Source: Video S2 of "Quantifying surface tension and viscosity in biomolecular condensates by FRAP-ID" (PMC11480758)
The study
The authors develop a method combining atomic force microscopy and fluorescence microscopy to measure surface tension and viscosity of liquid-like protein condensates in vitro. The test material is the prion-like domain of the protein ELF3, tagged with GFP, which phase-separates into droplets when pH is lowered. There are no cells.

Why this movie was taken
It belongs to the passive microrheology experiments, used as an independent comparison for viscosity. Fluorescent beads 50 nm in diameter are embedded in a condensate droplet and tracked by epifluorescence microscopy; their mean square displacement against lag time gives the type of motion and a diffusion coefficient. Single greyscale panel: the large round object is the droplet, the small bright spots are the beads. The main text does not say which fluorescence gives the fainter grey of the droplet. The printed clock runs from 0 to 407 s. Scale bar 10 µm.

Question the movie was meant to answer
How do the beads move within the droplet, and does their motion stay the same during the recording?

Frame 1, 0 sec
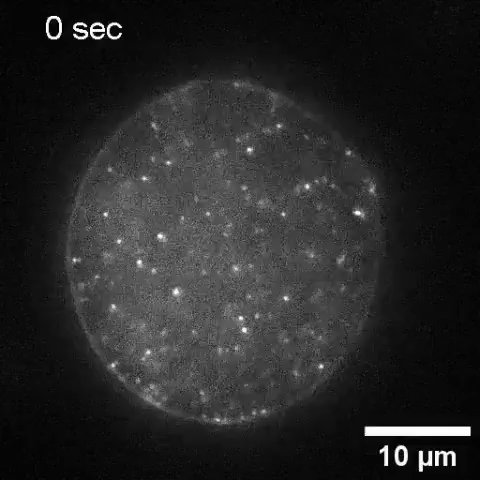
The droplet is a condensate of GFP-tagged ELF3 prion-like domain, a dense protein phase that separates from dilute solution when pH is lowered. In the plant, ELF3 is a clock protein whose prion-like domain has been linked to temperature-sensitive condensation; here only the purified domain is present. Weak, transient contacts between the disordered chains probably hold the phase together while letting molecules exchange partners, so it can flow, and surface tension pulls it toward a rounded shape. The 50 nm beads are passive probes: thermal collisions push them, and the surrounding protein resists. In a simple liquid their mean square displacement would grow linearly with lag time, giving a diffusion coefficient and hence viscosity; an elastic or ageing network would confine or slow them. Ageing is a real possibility, since this domain's condensates can mature into hydrogels when kept warm [PMC13431640].

At the start, the condensate is a single body about 30 by 33 µm with a smooth, continuous boundary, consistent with a liquid, though its slight elongation could reflect contact with the substrate or incomplete relaxation. Beads are dispersed through it, sharp or blurred according to depth, with few if any outside, so the dense phase retains them. Some line the lower edge, perhaps adsorbed at the interface. The brightest spots may be small clusters, which would diffuse more slowly. One frame cannot yet show mobility.

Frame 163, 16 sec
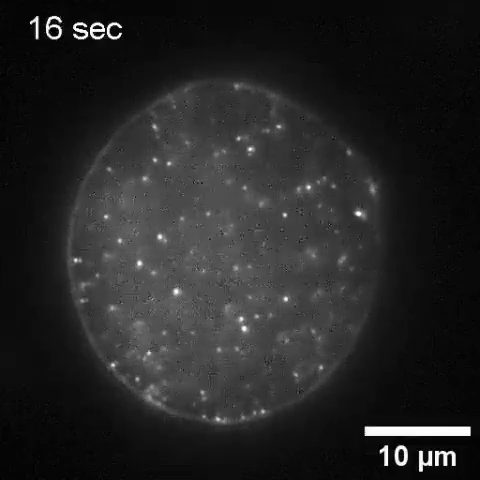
The beads move very little, so the condensate strongly resists thermal motion at this size scale. Over 16 s nearly every bright bead can still be matched to itself, most within about 0.1 µm of its starting place and one on the left flank about 0.2 µm away. In water, a 50 nm bead would typically wander more than 20 µm in that time, further than the droplet's radius. The small steps point in different directions over most of the droplet while its boundary stays put, which argues against stage drift and fits independent thermal jostling. On the flank that carries a bright cluster at its edge, beads lean outward by about 0.06 µm on average, too little yet to call a flow. A few beads dim or blur while others sharpen, probably from small movements in depth.

The close pair below the centre narrows slightly, from about 1.1 to 1.0 µm, and the beads along the lower edge keep their arrangement, showing no coalescence or interface exchange. Slow diffusion in a very viscous liquid and confinement in an elastic network would look alike over this interval; longer tracks are needed to separate them.

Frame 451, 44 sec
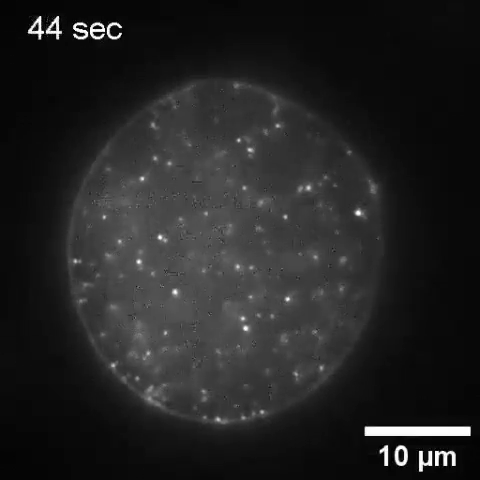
The beads keep creeping through the condensate, and on one flank part of that motion is shared, as if the protein phase there deforms slowly. Over 28 s the close pair below the centre and its neighbours shift about 0.15 µm toward the flank that carries the bright edge cluster, and 12 of 14 beads on that flank move outward, by about 0.09 µm on average. Beads on the opposite flank have no common direction: some step about 0.2 µm the other way, but their average is close to zero. Stage drift would carry both flanks alike, so a weak local flow of a few nanometres per second probably adds to thermal motion on one side. Each bead still takes random steps as large as this bias, so a chance alignment is not excluded.

The margin has moved by no more than about 0.05 µm. Such a flow could come from residual relaxation of the droplet or from spreading over the substrate; the frames do not say which. Shared motion would inflate long-lag displacement, making the material seem less viscous unless subtracted.

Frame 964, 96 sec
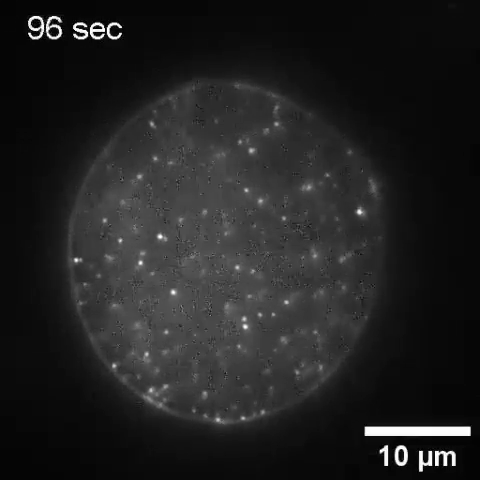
The beads continue a slow, mostly individual random walk through the dense protein phase. Over these 52 s the clearest ones end roughly 0.05 to 0.35 µm from where they were, about 0.15 µm typically, in scattered directions. The close pair below the centre narrows from about 1.0 to 0.75 µm, roughly half of it by 62 s, without merging. Of the sharp beads beside it, the nearest moves away and a farther one moves toward it, so neighbours are not carried together. Beads on the flank with the bright edge cluster again average about 0.07 µm outward, so the weak flow suspected there may persist beneath the random steps.

Compared with the roughly 0.1 µm steps over the first 16 s, this growth is what diffusion would give. A rough estimate is a coefficient of 1 to 2 × 10⁻⁴ µm²/s, implying a viscosity near 60 Pa·s if these are single 50 nm beads in a simple liquid; clusters would lower that. A gently elastic network is not excluded. The nearly stationary beads along the lowest edge and an outline that shifts by less than 0.1 µm show no gross relaxation.

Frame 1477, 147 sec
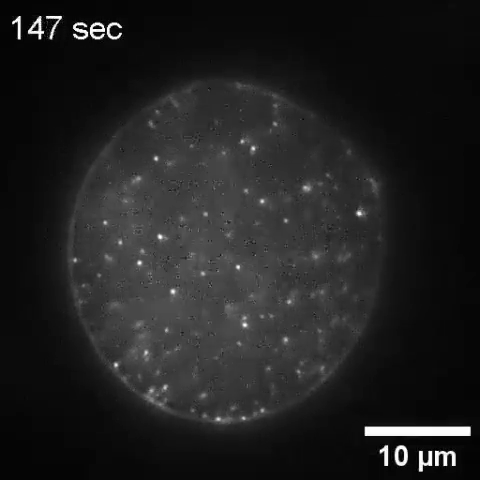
The condensate still lets its beads wander slowly and at about the same pace, with no sign that the protein phase is stiffening. Over these 51 s the clearest interior beads end 0 to 0.4 µm from where they were, typically just under 0.2 µm, much as in the previous interval of similar length. That keeps the rough diffusion coefficient between 1 and 2 × 10⁻⁴ µm²/s.

One flank also stretches outward. Ten of 12 beads near the bright edge cluster move toward the margin, by about 0.1 µm on average, and that margin now lies about 0.15 µm outside its starting position, while the opposite flank averages no movement. A slow local spreading or relaxation of the droplet fits this better than stage drift does.

Beads also move in depth: one just left of the centre sharpens between about 105 and 134 s, while a dimmer one to the right of the centre gradually fades. Two beads beside the close pair approach each other, from about 1.25 to 0.9 µm, and shift opposite to the pair, so local motion is largely independent.

The brightest beads on the left barely move; they may be larger clusters or simply have taken few net steps.

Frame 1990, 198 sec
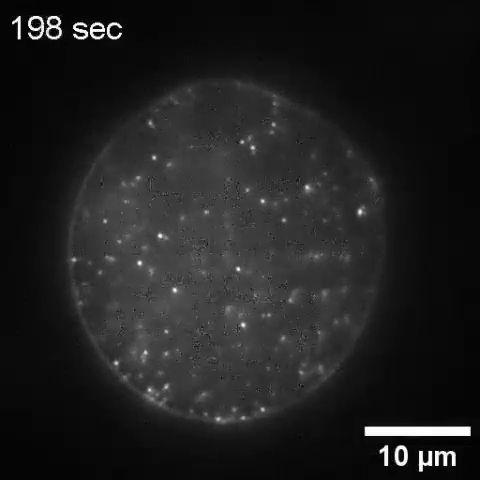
The condensate keeps its resistance to bead motion at nearly the same level, as expected if its protein network is neither stiffening nor loosening much. Over these 51 s the clearest beads end about 0 to 0.33 µm from where they were, typically near 0.17 µm, as in the two previous intervals. That again gives about 1.5 × 10⁻⁴ µm²/s and, for single beads in a simple liquid, about 60 Pa·s. Directions differ even among central beads, and the flank that had been stretching outward shows no net bead movement here, so thermal motion dominates.

One of the bright left-hand beads moves about 0.2 µm while two nearby hardly shift, so brightness alone is weak evidence for slow clusters.

The upper bead of the close pair fades by about 172 s while its partner stays sharp. It probably left the focal plane; the partner does not visibly brighten, giving no support for merging, though bleaching is possible. Another bead, left of and below the pair, sharpens meanwhile, which argues against focus drift alone. The two beads beside the pair keep approaching, from about 0.9 to 0.5 µm, still as two spots; a random encounter explains this without attraction.

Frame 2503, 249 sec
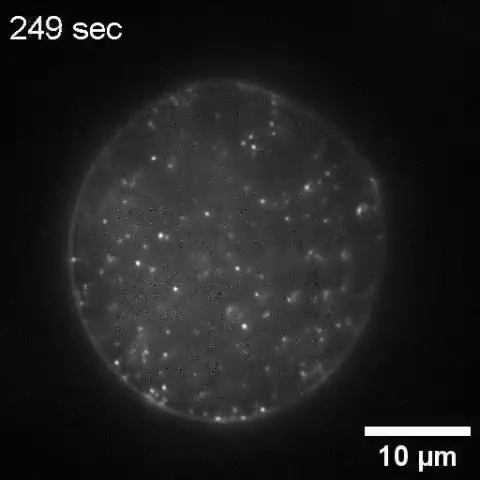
The protein phase still yields to the beads at much the same slow pace through 249 s. Over these 51 s the clearest interior beads end 0 to about 0.3 µm from where they were, typically near 0.15 µm and in scattered directions. That again implies a coefficient of 1 to 2 × 10⁻⁴ µm²/s; the slightly smaller steps are within the scatter of so few beads and are not evidence of hardening.

Two beads near the lower left margin draw together from about 1.6 to 1.15 µm, mostly after 224 s, while their neighbours move differently. The two beads right of the former close pair also close from about 0.5 to nearly 0.35 µm, so their images start to fuse. Independent diffusion explains both without attraction or flow. One central bead dims as another, above the former close pair, sharpens, so depth motion also continues.

Two beads on the lowest rim stay within about 0.05 µm, far less than interior ones, whereas others on the margin move as much as 0.25 µm. Some edge beads may therefore be pinned at the interface or substrate, and including them would bias the viscosity upward.

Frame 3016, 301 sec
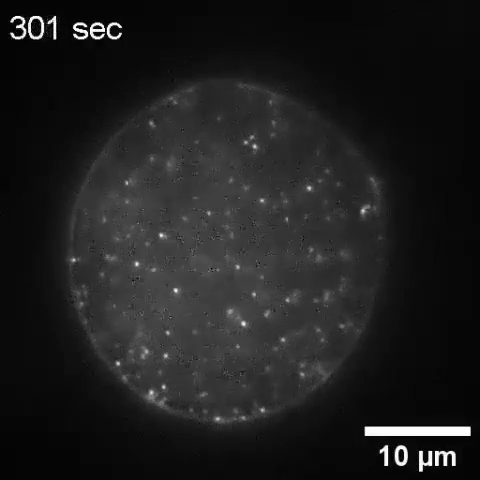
The condensate offers the beads much the same heavy resistance as before, so I see no clear ageing through 301 s. Over these 52 s the clearest interior beads end 0 to about 0.3 µm from where they were, typically near 0.15 µm. That again gives about 1.4 × 10⁻⁴ µm²/s, or roughly 60 Pa·s for single beads in a simple liquid. A modest change in viscosity would still be hidden by so few tracks in one interval.

One flank stretches outward again. About 11 of 13 beads there move toward the margin, by 0.14 µm on average, and the bright edge cluster moves nearly 0.4 µm, while the opposite flank averages no movement. The margin on that side now lies about 0.3 µm outside its starting position, so the protein phase itself is probably creeping there.

The three close beads near the top remain separate and shift slightly in that direction too, which slow local deformation or chance could explain.

Movement in depth also continues: a bead at the upper left fades by about 284 s while one just below and to its left sharpens, and a blurred bead beside the bright one below the centre sharpens by about 293 s. These opposite changes argue against bleaching or uniform focus drift alone. The lowest edge beads stay in place, consistent with pinning there.

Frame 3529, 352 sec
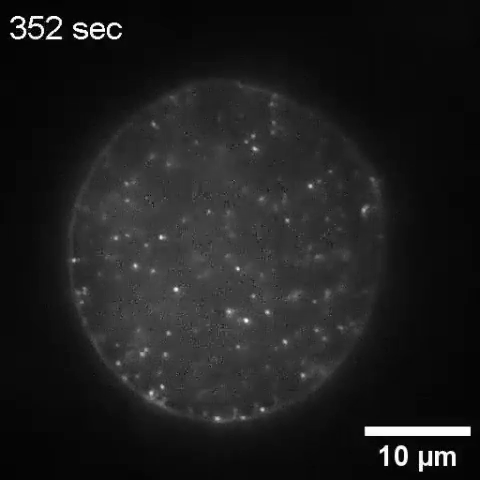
The protein phase goes on yielding to thermal pushes at nearly the same rate. Over these 51 s the clearest interior beads end about 0.03 to 0.4 µm from where they were, typically near 0.15 to 0.2 µm. This again gives 1 to 2 × 10⁻⁴ µm²/s, or about 60 Pa·s for single beads in a simple liquid. The slight rise from the previous interval is within the scatter and is not evidence of softening.

The bright bead below the centre makes the largest clear move, about 0.4 µm, gradually rather than in one jump. That suggests creeping through the network, not a sudden release from a cage. In the upper trio, two beads move apart from about 0.95 to 1.25 µm, so local deformation is not carrying them together.

The spot right of the bright bead becomes compact and bright by about 340 s. It is the two beads that have been converging, now too close to resolve as separate spots, so the brightening probably reports overlap as well as focus; one frame cannot say whether they touch or lie at different depths. Another bead farther right fades. The lowest edge beads and the outline stay in place over this interval, consistent with pinning there.

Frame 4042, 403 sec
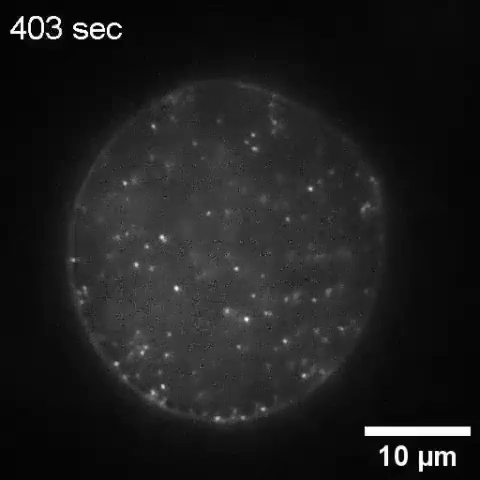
The condensate keeps its slow viscous grip on the beads to the end of the recording, with no clear sign of gelling or softening. Over these 51 s the clearest interior beads end about 0.05 to 0.3 µm from where they were, typically near 0.13 µm, in differing directions. That gives roughly 1.1 × 10⁻⁴ µm²/s, close to 80 Pa·s for single beads in a simple liquid. Steps are slightly smaller than before, but in one interval with so few tracks this is weak evidence of hardening.

The two beads that had overlapped right of the bright bead come apart again. Their joint spot lengthens by about 370 s and shows two peaks roughly 0.4 µm apart at 403 s. They met and parted, so they did not fuse or stick permanently, as expected of separate probes wandering in a liquid.

The bright bead below the centre, which made the largest move last time, now ends only about 0.1 µm away, which favours random wandering over sustained flow. A left-hand bead fades while a nearby one sharpens, so movement in depth continues. The lowest edge beads stay put.

Similar steps in successive intervals support steady motion, but pure viscosity versus weak elasticity must be judged from mean square displacement across many lag times.

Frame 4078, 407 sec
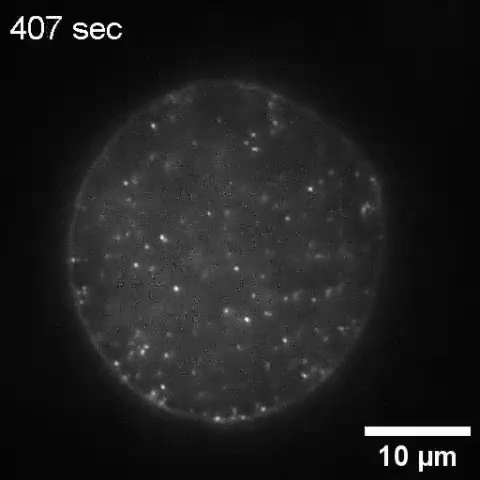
The condensate did not visibly change over these last 4 s: nearly every clear bead stays within about 0.05 µm of its place, and the outline and edge beads hold still. That is what slow diffusion predicts, since a coefficient near 1.5 × 10⁻⁴ µm²/s gives about 0.05 µm in 4 s. Steps this small are close to the error in locating a bead, so they cannot be read as trapping or hardening.

Taken over the whole recording, interior beads show mean square displacement rising almost exactly in proportion to lag time from about 10 to 200 s, with an exponent near 1.0 and no plateau. That is Brownian motion in a very viscous protein liquid; any elastic caging must relax within about 10 s or be too weak to show. The pace eases by only about 15% from the first half to the second, far less than gelation would give. Position error adds a constant to the mean square displacement, which can look like subdiffusion at short lags, so longer lags from interior beads are the better guide to viscosity, after allowing for the slow outward creep on one flank.

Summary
The droplet is a dense phase of GFP-tagged ELF3 prion-like domain. Weak contacts between disordered chains probably hold it together while constantly exchanging, so the beads move only as fast as the protein makes way for them. At 0 s, beads lie throughout a smooth body about 30 by 33 µm. Typical displacement was about 0.1 µm by 16 s and 0.13 to 0.17 µm over each later interval of about 50 s. From 0 to 407 s, 29 clear interior beads moved from almost nothing to about 1 µm, with a root-mean-square near 0.5 µm. That gives about 1.5 × 10⁻⁴ µm²/s, or roughly 60 Pa·s for single beads in a simple liquid. A review lists 24 Pa·s for this domain by the authors' FRAP-ID method [PMC12289542]; bead clusters would make the bead value too high. Beads kept entering and leaving focus. The close pair below the centre narrowed from about 1.1 to 0.75 µm by 96 s, and one member was gone from focus by 198 s, without evidence of merging. Two beads beside it converged from 1.25 µm at 96 s, overlapped around 340 s and were two spots again by 403 s, so they did not fuse or stick permanently. The droplet's fluorescence fell by about a quarter, fastest early, probably by bleaching.

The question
The beads creep in small, mostly independent steps, and the movie now answers well how. Their mean square displacement grows in proportion to lag time from about 10 to 200 s, with an exponent of 1.03 (95% range 0.99 to 1.08), and caged beads would have reached a plateau. This is Brownian motion in a viscous liquid; elasticity that relaxes within about 10 s is not excluded. The motion stays nearly the same: the pace in the second half is about 15% lower than in the first (95% range about 6 to 24%), which could be slight stiffening or less flow, but not gelation. Superimposed on it, one flank stretches. Beads on the side with the bright edge cluster drift outward at about 1.5 nm/s, some 0.6 µm over the recording, and that margin advances about 0.3 µm, while the opposite flank stays still. The 0, 96, 198, 301 and 407 s frames show this best.

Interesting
1. Two beads on the lowest rim moved only about 0.1 µm in 407 s, with mean square displacement some twenty times below interior beads, but most other rim beads moved 0.15 to 0.65 µm. A few may be pinned to glass while others slide along the interface. Moderately sure of the difference, unsure of the cause. Test with three-dimensional tracking and different glass coatings.

2. A bead-poor, dimmer zone near the top persists throughout. It could be a memory of droplet growth or fusion, since diffusion over 10 µm at this rate would take about two days. Low confidence, because thickness or focus could contribute. Test by fusing droplets with and without beads and imaging in depth.

3. The slight elongation hardly relaxes. With the study's surface tension of 49 µN/m and 24 to 60 Pa·s, a free droplet this size should round up within about 10 to 40 s, and in the companion fusion movie two droplets about 4 µm wide relax with a time constant near 5 s. Something, probably contact with the substrate, therefore holds most of the outline, and the creeping flank may be a contact line that slips. Moderate confidence in pinning, low in the slipping. Test with side-view imaging and non-stick glass.

